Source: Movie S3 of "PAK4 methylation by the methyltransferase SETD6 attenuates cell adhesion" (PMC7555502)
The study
The authors examine methylation of the kinase PAK4 by the methyltransferase SETD6 in the human breast adenocarcinoma line MDA-MB-231, using cells stably expressing empty plasmid, Flag PAK4 wild-type, or Flag PAK4 K473R, a mutant that SETD6 cannot methylate at lysine 473.

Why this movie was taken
It belongs to the single-cell migration assay. Sparse cells (5,000 per well, 48-well plate) were serum starved overnight, then given complete medium with Hoechst (a DNA stain) and imaged with a 20x objective every 5 min for 4 h; 49 frames fit this. The frames are a single grey panel that looks like brightfield. The thin multicoloured line is apparently a TrackMate (Fiji) track of one cell; it is drawn in both the first and last frames, and its colour code is not stated. No label, clock or scale bar is visible. Which of the three cell lines is shown is not stated.

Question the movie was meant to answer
How does a single cell of this line move over 4 h, and what does its shape look like meanwhile?

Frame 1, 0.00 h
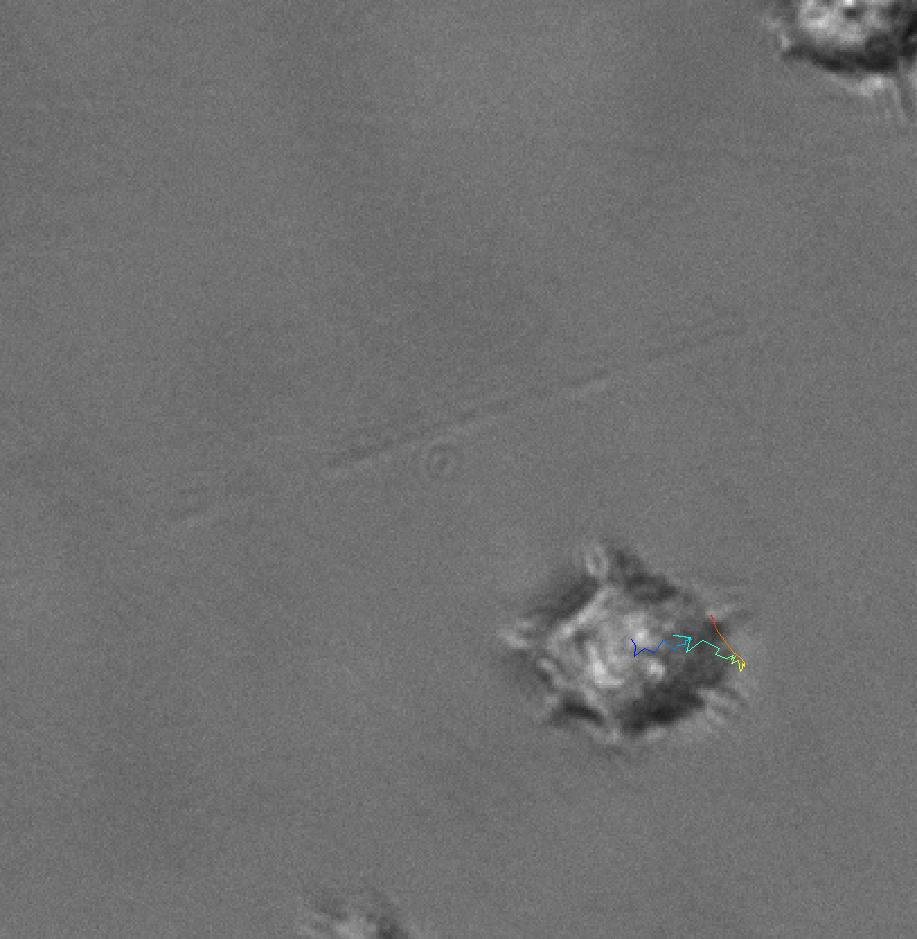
The subject is a lone MDA-MB-231 cell, a mesenchymal-like breast cancer cell that crawls without needing neighbours. In such cells, Rac- and Cdc42-driven actin polymerisation pushes out protrusions, integrin adhesions grip the substrate, and myosin II pulls the nucleus and rear forward. PAK4, a Cdc42 effector, could act on both sides of this cycle. In colorectal cancer cells it acts on LIMK1 and cofilin, which tune actin turnover (PMC5463071), and it binds the integrin β5 tail, a link implicated in adhesion and motility (PMC9669019). However, in other cell lines it was not found at focal adhesions (PMC4466050). The experiment asks whether methylation of PAK4 at lysine 473 by SETD6 alters that balance, although this frame does not reveal which line is shown. Serum has just been restored after overnight starvation, so growth factor signalling is probably rising.

At the start the cell is attached but not clearly polarised. Its thick, granular body, which should hold the nucleus, is surrounded by a thinner margin, and short spikes, either filopodia or retraction fibres, project from several sides; no single broad lamellipodium dominates. The closest neighbours are well separated, so contact should not be steering it. The full track is already drawn: one end lies over the cell body, probably the start, and the path reaches only about the cell's present edge, predicting limited net displacement. Because it is drawn in the frame of the image, any stage drift would count in it as movement of the cell.

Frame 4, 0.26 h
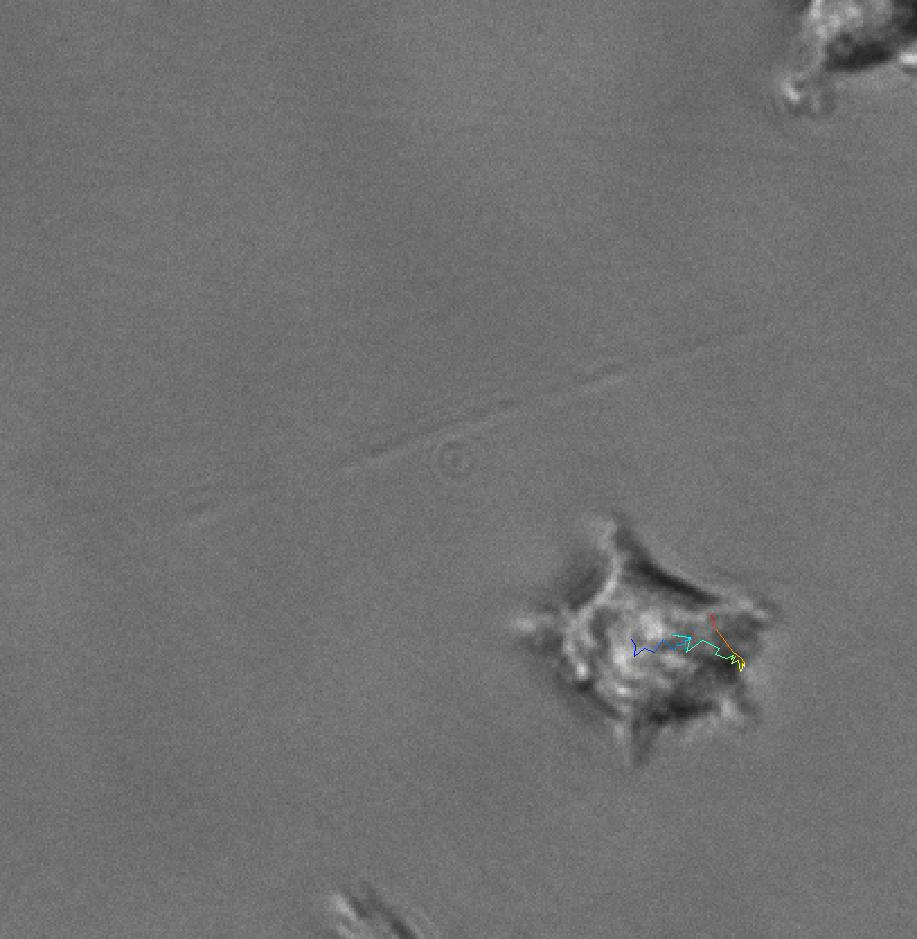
The cell is consolidating its many short spikes into a few broader, anchored arms, so it is exploring several directions at once without yet choosing a front. Over about 15 minutes, arms lengthen at the top, the bottom and the upper corner of the side the track leads toward, while a thin spike at the lower left, visible partway through, is lost. The left-hand projection persists.

The margin between the top arm and the track-side arm bows inward, as expected when an edge under cortical tension hangs between two adhesion sites. Actin polymerisation is probably extending the tips, integrin adhesions holding them, and actomyosin pulling the membrane between them taut. Adhesions and myosin are not labelled, so this is inferred from shape.

The thick body barely moves, probably because the opposing arms balance each other's pull. The upper neighbour also extends a protrusion, which fits a shared response to serum, though ordinary spontaneous protrusion would look the same.

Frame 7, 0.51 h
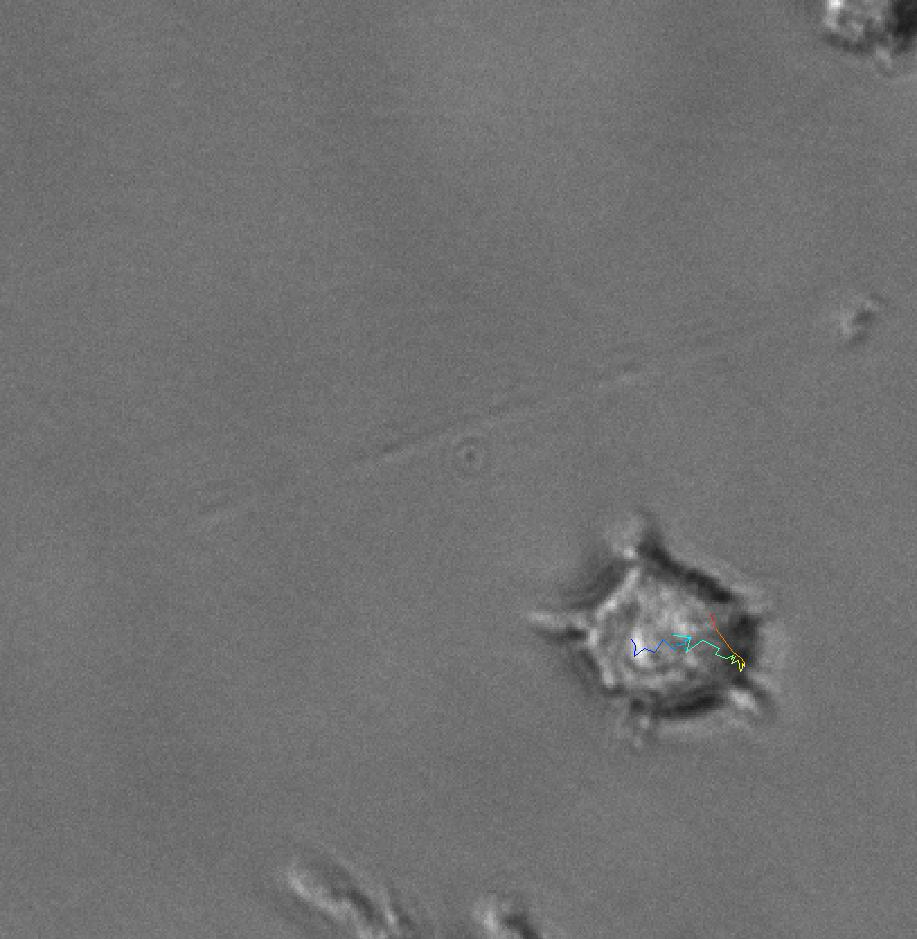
The cell is remodelling its arms unequally, a possible first step toward polarity, though it has not committed to a front. The bottom arm, which I called anchored, was short-lived: it shortens within minutes, turns ragged and ends as thin spikes, probably because its adhesions failed to mature or were disassembled. The left arm holds but narrows into a slender tether as the thick body's left boundary draws away from its tip, as expected of a trailing attachment under actomyosin tension.

On the track side, small spikes come and go, the lower corner becomes a more distinct stubby projection, and the margin up to the top arm bows in less. Weaker tension or new membrane filling the gap could both explain that. The whole cell appears to shift toward the track side, but background marks shift by the same amount, so this is stage drift and the cell has not moved across its substrate.

The upper neighbour quickly withdrew its protrusion, weakening the idea of a sustained shared serum response.

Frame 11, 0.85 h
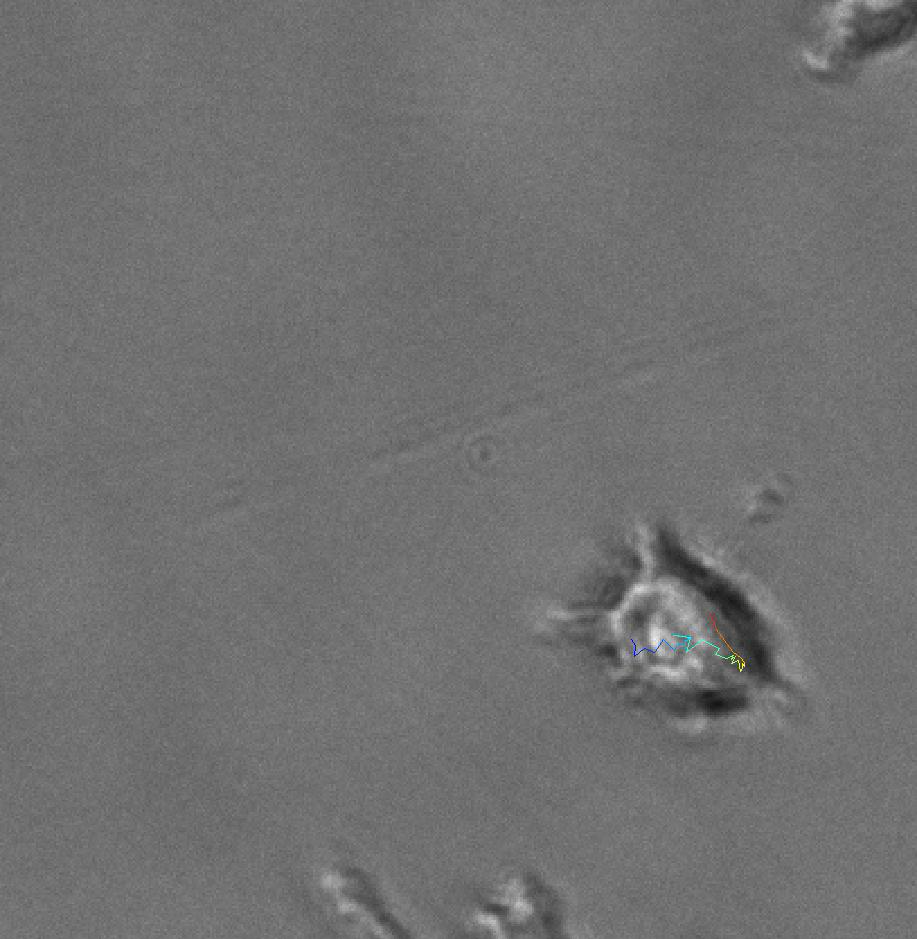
The cell is simplifying its outline into a rough triangle by giving up corners and keeping one, rather than advancing a broad front. The upper track-side corner is absorbed, while the lower corner grows into a pointed arm, clearest from about 0.77 h. A nearly straight edge now spans from this arm to the top arm. That edge lies no farther out than at 0.51 h, so there is no sign of lamellipodial growth along it; withdrawal of the corner, with cortical tension straightening the membrane between two remaining attachments, explains it better. Only the pointed arm is a candidate site of net actin-driven protrusion.

The thick body becomes rounder and more compact, and the thin margin beside it widens because the body draws back from the edge rather than because the edge spreads. The cell centre moves very little once the shift of background marks is removed. The remains of the bottom arm have gone, and the left attachment changes from a blunt-tipped tether to faint thin strands, consistent with retraction fibres at a rear not yet released.

The upper neighbour protrudes again, which fits repeated protrusion and withdrawal.

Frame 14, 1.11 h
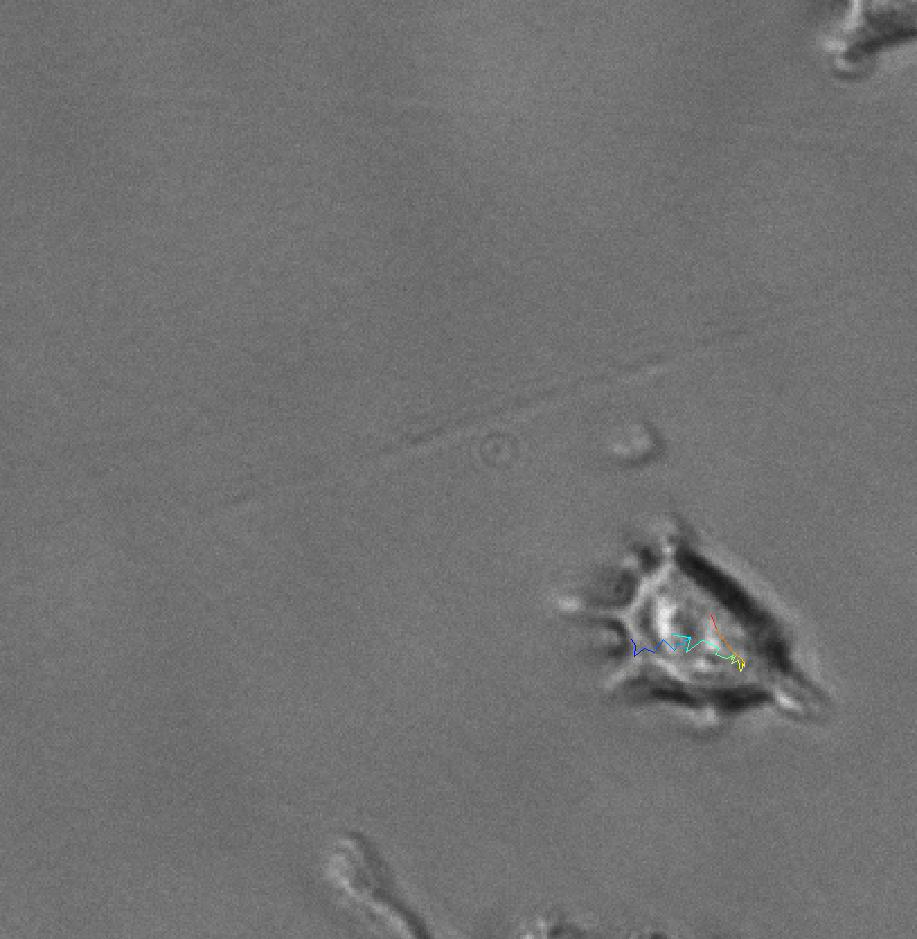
The cell is now focusing its protrusion on one corner. The pointed arm at the lower track side first splays into several fine projections at about 0.94 h, then consolidates into a single thicker arm by 1.02 h and lengthens slightly. Local actin assembly, stabilised by new adhesions, would explain this.

The long edge up to the top arm stays straight but falls back by about 4% of the cell's width, so it behaves like a taut side held between two attachments, while the pointed arm is, for now, the only candidate front.

The granular body turns from round to roughly triangular and stretches toward that arm, as if under tension, but its rear boundary barely advances beyond the shift of background marks. Across the rear, the membrane curves inward between several thin strands, and the left one keeps a distinct tip. This suggests contraction against attachments not yet released, although sharper focus may make the strands clearer. The cell is therefore changing shape without translocating.

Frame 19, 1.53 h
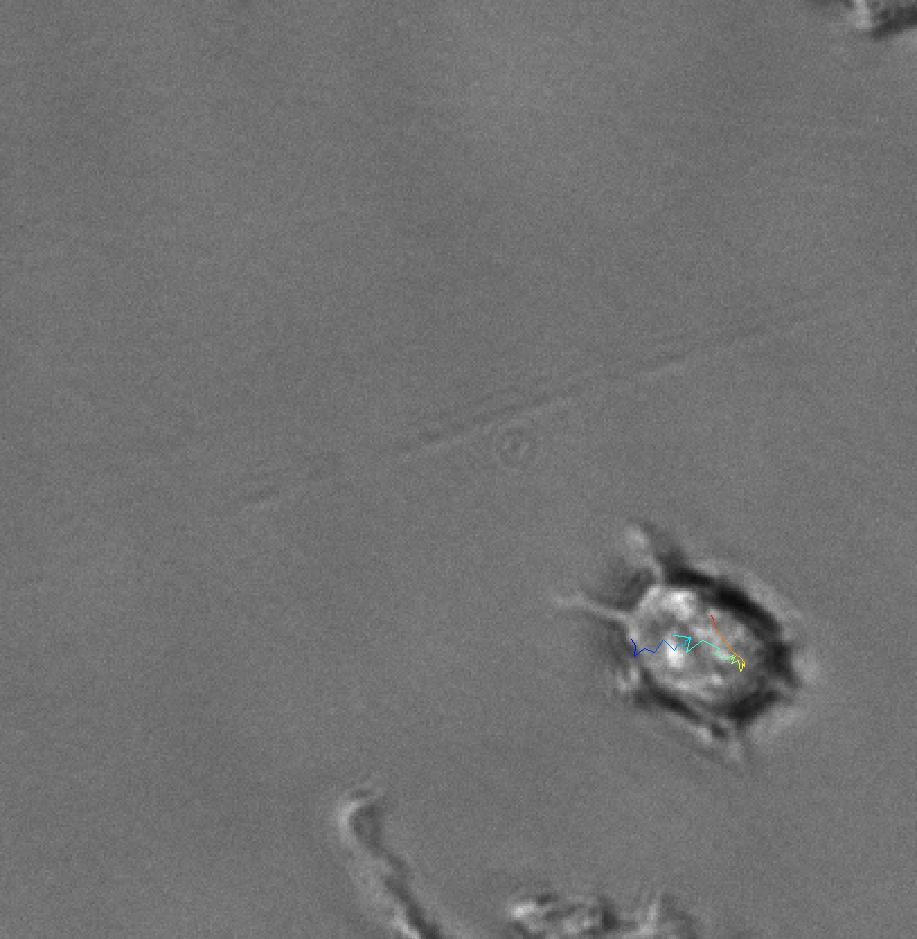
The cell is losing the front it had focused and recoiling away from it. The pointed arm persists to about 1.28 h, shortens by 1.36 h, frays into fine projections at 1.45 h and is gone by 1.53 h, probably because its adhesions never became strong enough to resist contraction. As it withdraws, the taut side falls back by about 7% of the cell's width and rounds off, and the cell's centre shifts by nearly a tenth of its width away from the lost arm, toward the left tether and the lower side, even though the background drifts the other way. The granular body changes from a stretched triangle to a broad, brighter oval. Together these fit release of tension at one end and recoil into a thicker shape, though focus may add to the brightness.

Protrusion restarts elsewhere: a blunt arm re-forms at the top and small spikes appear below by 1.45 h. At the presumed rear, several strands reduce to one main tether on the left, but this briefly broadens at 1.45 h, so it may be an active protrusion as well as a passive retraction fibre. The cell has lost polarity and resumed exploring, and what movement it makes is backward.

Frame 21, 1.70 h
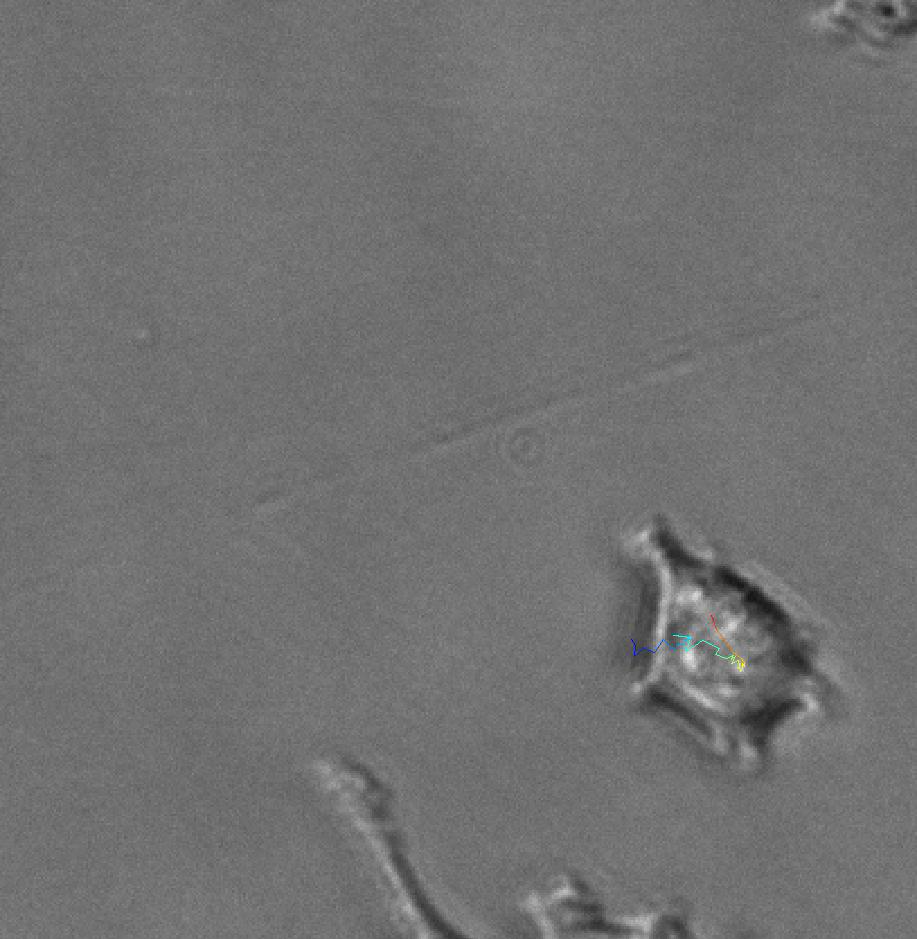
The cell is re-spreading from its compact state and has given up its last long trailing attachment. The left tether is gone by 1.62 h, and the margin there then becomes a smooth inward arc between the broadened top arm and a lower-left corner. Loss of the tether's adhesion, followed by actomyosin pulling the edge taut between the remaining anchors, would explain this, although withdrawal of an active protrusion is also possible.

On the track side, small lobes and spikes appear by 1.62 h near where the earlier arm collapsed, and by 1.70 h they resolve into two short projections with a concave edge between them. Actin assembly is probably restarting there. The granular body looks less bright and more angular, consistent with flattening, though focus may contribute.

The gain is mainly on the track side and the lower side, where the margin moves out beyond the background drift, and the footprint grows by about a tenth despite the loss of the tether. The cell's centre moves back toward the track side by about 6% of its width, undoing part of the earlier recoil rather than making new ground. Meanwhile, the lower neighbour extends its long process, directed away from this cell.

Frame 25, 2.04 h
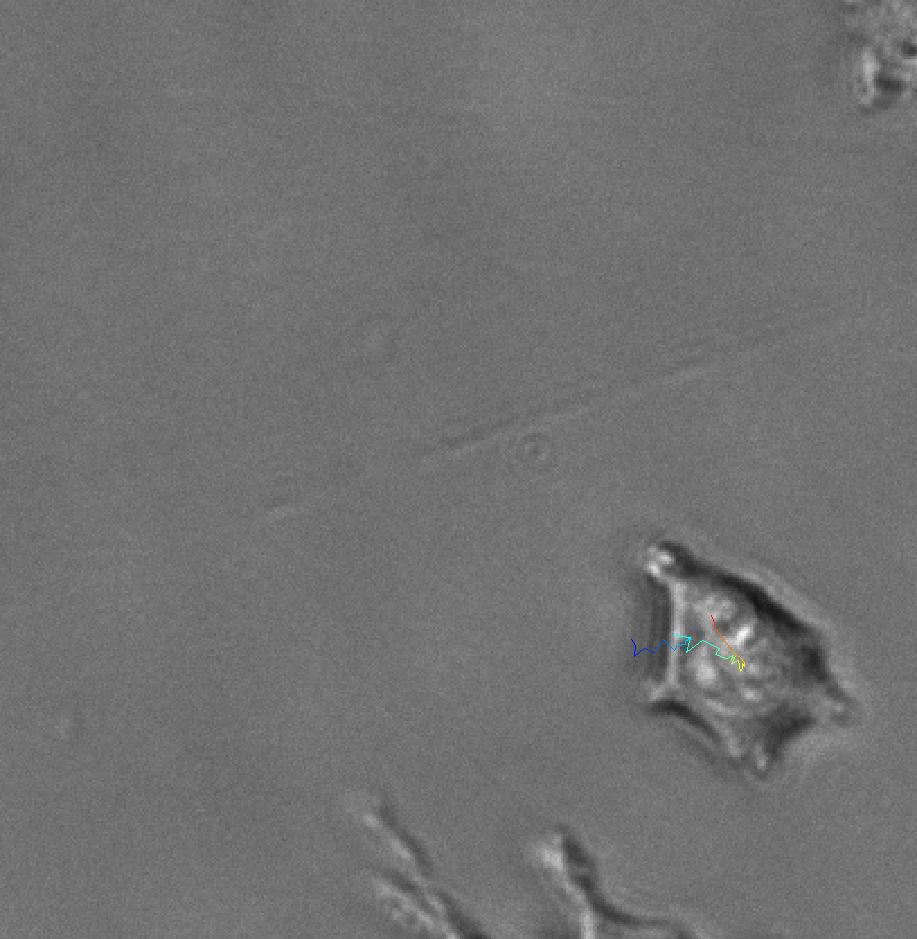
The cell is slowly building an axis, extending a track-side arm while its upper arm gives way. By 1.79 h the upper of the two new track-side projections swells into a blunt lobe, then tapers to a point by 2.04 h, advancing beyond the background drift. Actin assembly probably drove the lobe; partial withdrawal of its edges around a surviving adhesion could leave the pointed arm.

The top arm holds its length at first, then shortens and rounds into a granular knob, most clearly by 2.04 h, as expected if weakening adhesions let actomyosin pull it in. The left edge straightens early, then merely follows the drift, so the retraction there has stalled. The body is not clearly translocating.

The lower neighbour's long process thins, retracts and splits into strands, while another nearby arm lengthens toward this cell. They remain apart, so contact still does not explain the tracked cell's remodelling.

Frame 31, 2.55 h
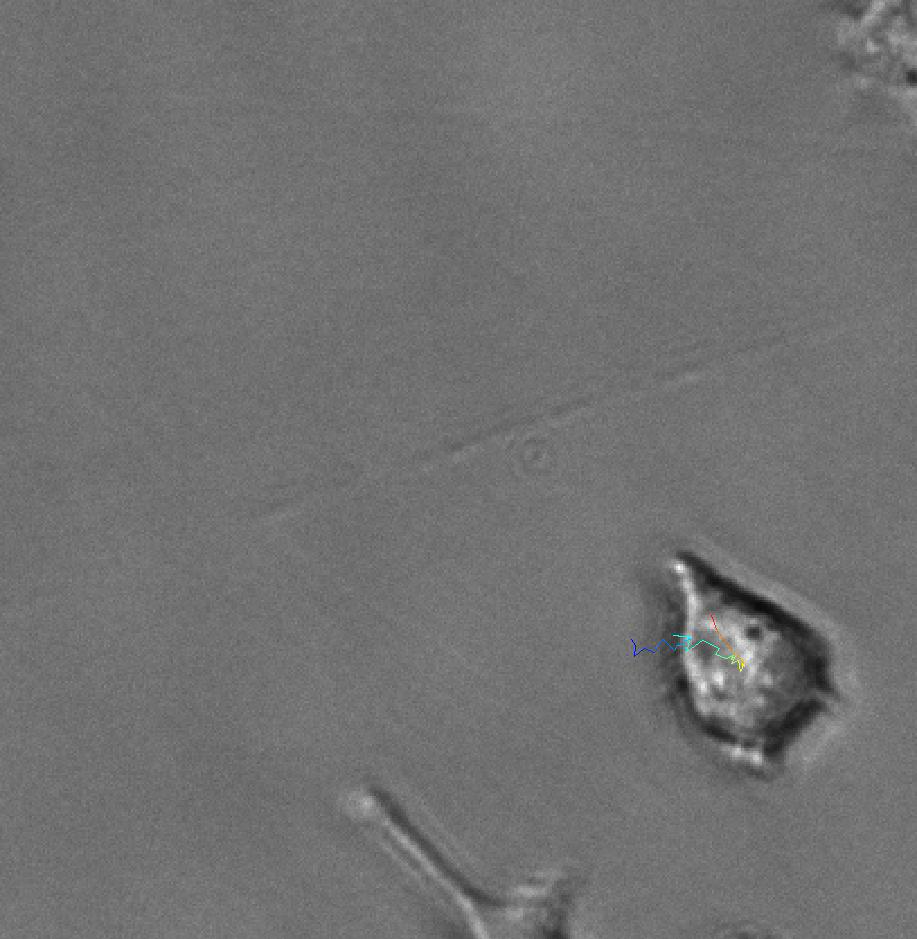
The cell is drawing in its former rear while its far side holds, turning into a teardrop rather than extending the axis I described. The lower-left corner holds to about 2.21 h, frays, and is absorbed by 2.55 h, leaving a smooth curved edge, and the rear margin moves inward by about 7% of the cell's width. On the track side the arm is reduced to a few short spikes by 2.30 h, but less because its tip pulls back than because the margin beside it fills out to meet it. The lower projections shrink to small bright knobs. Loss of rear adhesion under continuing actomyosin tension would explain the retraction.

The top arm does not collapse as I expected: its knob thins into a tapered point that persists, probably around a surviving adhesion. The footprint falls by about a tenth, most of it by 2.13 h, and because only one side retracts the cell's centre shifts about 5% of its width toward the track side. With the background now nearly steady, this is a small real advance, achieved by the rear coming in rather than by a growing front.

The brighter body suggests thickening, though focus may contribute. A dark round spot, distinct from 2.38 h, may be a vacuole. The lower neighbour's nearer arm withdraws as its farther process thickens again, making contact less likely.

